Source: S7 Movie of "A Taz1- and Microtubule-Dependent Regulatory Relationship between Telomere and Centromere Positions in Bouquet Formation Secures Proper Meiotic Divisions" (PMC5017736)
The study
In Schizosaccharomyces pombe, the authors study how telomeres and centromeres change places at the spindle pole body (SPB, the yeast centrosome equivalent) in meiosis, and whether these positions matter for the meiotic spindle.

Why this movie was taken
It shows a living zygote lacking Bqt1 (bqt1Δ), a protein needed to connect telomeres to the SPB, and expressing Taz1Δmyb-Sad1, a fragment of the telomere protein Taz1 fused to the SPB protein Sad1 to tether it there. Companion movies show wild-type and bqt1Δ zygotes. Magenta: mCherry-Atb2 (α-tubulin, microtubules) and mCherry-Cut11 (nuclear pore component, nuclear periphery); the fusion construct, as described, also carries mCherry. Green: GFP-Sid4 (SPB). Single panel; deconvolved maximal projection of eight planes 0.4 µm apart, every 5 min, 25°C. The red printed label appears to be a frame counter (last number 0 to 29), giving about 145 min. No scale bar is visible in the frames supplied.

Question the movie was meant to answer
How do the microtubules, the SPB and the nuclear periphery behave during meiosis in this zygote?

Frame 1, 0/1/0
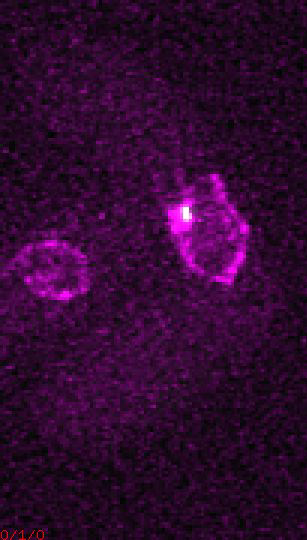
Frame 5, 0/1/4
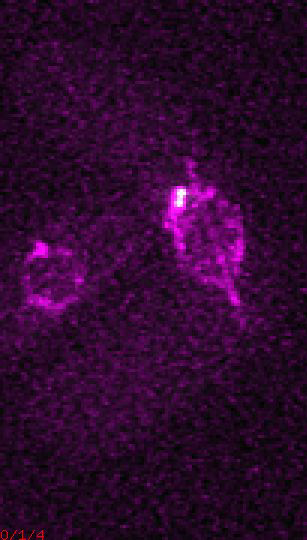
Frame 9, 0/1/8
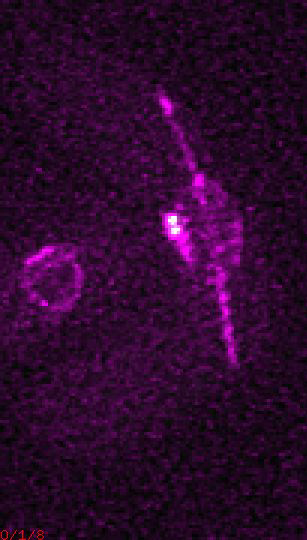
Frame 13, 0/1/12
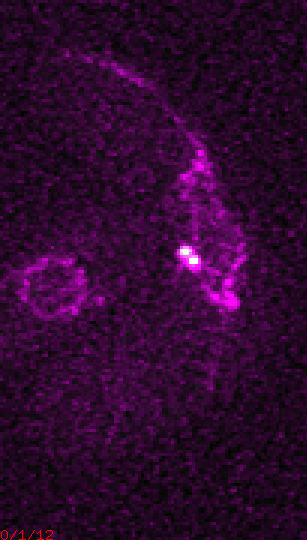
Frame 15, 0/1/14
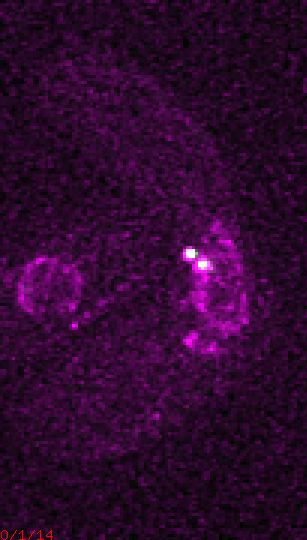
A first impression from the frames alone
A spindle-like bundle elongates in meiosis I with no Sid4 at either end. The frames show a thin mCherry bundle leaving both nuclear ends, with a faint streak sometimes crossing the nucleus (frames 6 and 8), while both Sid4 bodies stay together on the flank. It elongates slowly, deforms the Cut11 outline and disappears within about 5 min. SPB-independent meiotic arrays are known in other bouquet-deficient zygotes (cited in the notes), so the class is not new. Here, however, it persists with Taz1 placed at the SPB, and no SPB lies at even one end. My inference is that it is a self-assembled spindle under normal cell-cycle control. A cytoplasmic bundle lying over the nucleus is not excluded.

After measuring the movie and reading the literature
A spindle without its poles, already reported
In this one yeast zygote a long thin microtubule rod grows from both ends of the nucleus while both spindle pole bodies stay at its side; the paper itself names, counts and pictures such "nonpolar" spindles.

In fission yeast, meiotic spindles normally grow between two spindle pole bodies set into the nuclear envelope. In this single bqt1Δ zygote carrying Taz1Δmyb-Sad1, thin microtubule arms instead leave opposite ends of the nucleus while both Sid4 bodies stay together on the flank. The arms are real. They are absent in frames 1-3 and start at frame 4. End-to-end length goes from about 172 to about 350 px, unevenly, and the upper arm fades as it grows. That is roughly 6 to 12.5 µm by an estimated scale. Green at the tips is 13-20, against about 240 at the SPBs and 12-13 in empty background. The arms vanish within 5-10 min.

What counts against the spindle reading comes first. If the arms are one rod through the nucleus, a line should cross it. Against a null from nuclei before and after the bundle, only 2 of 20 half-nuclei show one, frame 6 clearly and frame 8 marginally. The same measure finds wild-type and monopolar spindles in 5 of 5 frames. A thin bundle hidden by the Cut11 rim would give this result, but so would cytoplasmic bundles. Tests of position, polarity and chromosome attachment need other markers and cannot be run here.

What counts for it: the arms lie at opposite nuclear ends, the outline tapers into them, and they last, by eye, about as long as the meiosis I spindles in the wild-type and bqt1Δ movies, which carry Sid4 at two ends and one end respectively. Tapered nuclei with tethers are described for intranuclear bundles without SPBs.

The source paper reports the finding. Fig 9A prints this cell at 30 and 50 min. Fig 9B defines "Nonpolar: an SPB-lacking spindle", marks both SPB-free poles, and plots about 13 of 22 such cells against about 1 of 45 for bqt1Δ alone (my bar readings). The text cites this movie for it. So the fusion promotes the bundle; it does not merely fail to prevent it. The authors' cause is that centromeres leave the SPB when telomeres are already detached. Fig 7C supports the centromere release in populations; nothing in this movie tests it.

The nearest other paper I opened, PMC8435293, characterises SPB-free self-assembled spindles in bqt1Δ sad1.2 zygotes, with a mean maximum length of 7.9±3.8 µm. "Self-assembled" and "normal cell-cycle control" remain inferences for this cell. What is left is a length and a disassembly time from one cell, within the known range. The observation is confirmed, the interpretation is reasonable but partly untested, and neither is new.

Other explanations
1. Cytoplasmic bundle or bundles lying over or abutting the nucleus: about 10%. For: the line across the nucleus is within the null in 18 of 20 half-nuclei, although wild-type and monopolar spindles are detected. Against: two arms at opposite ends, outline tapering into them (frames 11-13), stage, and the authors' classification. A thin bundle could also be hidden by the Cut11 rim in projection.
2. SPB-nucleated bundle that then lost its poles: about 5%. For: the SPB is about 40 px from the upper stub at f4-6. Against: the longer early arm is at the far end and Sid4 is at neither tip in any of 10 frames. An event between 5-min frames is not excluded.
3. A small amount of Sid4 at the tips, undetected: about 2%. Tip green is 13-20 against 12-13 in empty background and about 240 at SPBs.
4. Artefact of drift, bleed-through or display: under 1%.
Rivals 2 and 3 can overlap with the main reading.

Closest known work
PMC5017736 (source; text in sections and Figs 7, 9, 10 opened): the same cell and class, pictured and counted. Nothing of the main finding is left as new.

PMC8435293 (opened in passages), the nearest other paper: bqt1Δ sad1.2 zygotes form self-assembled spindles with dislodged SPBs, Ase1-dependent length, maximum 7.9±3.8 µm (12.9±4.7 µm without Klp6). It cites a 2019 paper for such arrays in about 60-80% of cells (not opened). Same: SPB-free meiosis I bundle. Differs: a sad1 mutation rather than the Taz1 fusion; chromosomes were followed.

PMC1993828 (opened in passages): intranuclear bundles without SPBs make lemon-shaped nuclei with one or two tethers. Differs: interphase cells and a model.

PMC4332249 (attempted; not in the collection): known only through citations.

Left over: a length and disassembly time for one cell.

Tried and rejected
Automatic thresholding broke the bundle into pieces, so paths were traced between hand-placed tips. First tip seeds for frames 11-13 were off the line and were replaced. A first contrast measure was inflated by the nuclear rim. The second suggested weak crossing lines in several frames; a null test rejected all but frame 6 lower and, marginally, frame 8 upper. The null itself reaches 10.4 (95th percentile) in frame 16, so even frame 6 is not decisive alone. Midzone dimness was not interpreted because projection over the Cut11 rim is unreliable. Six literature searches were run.

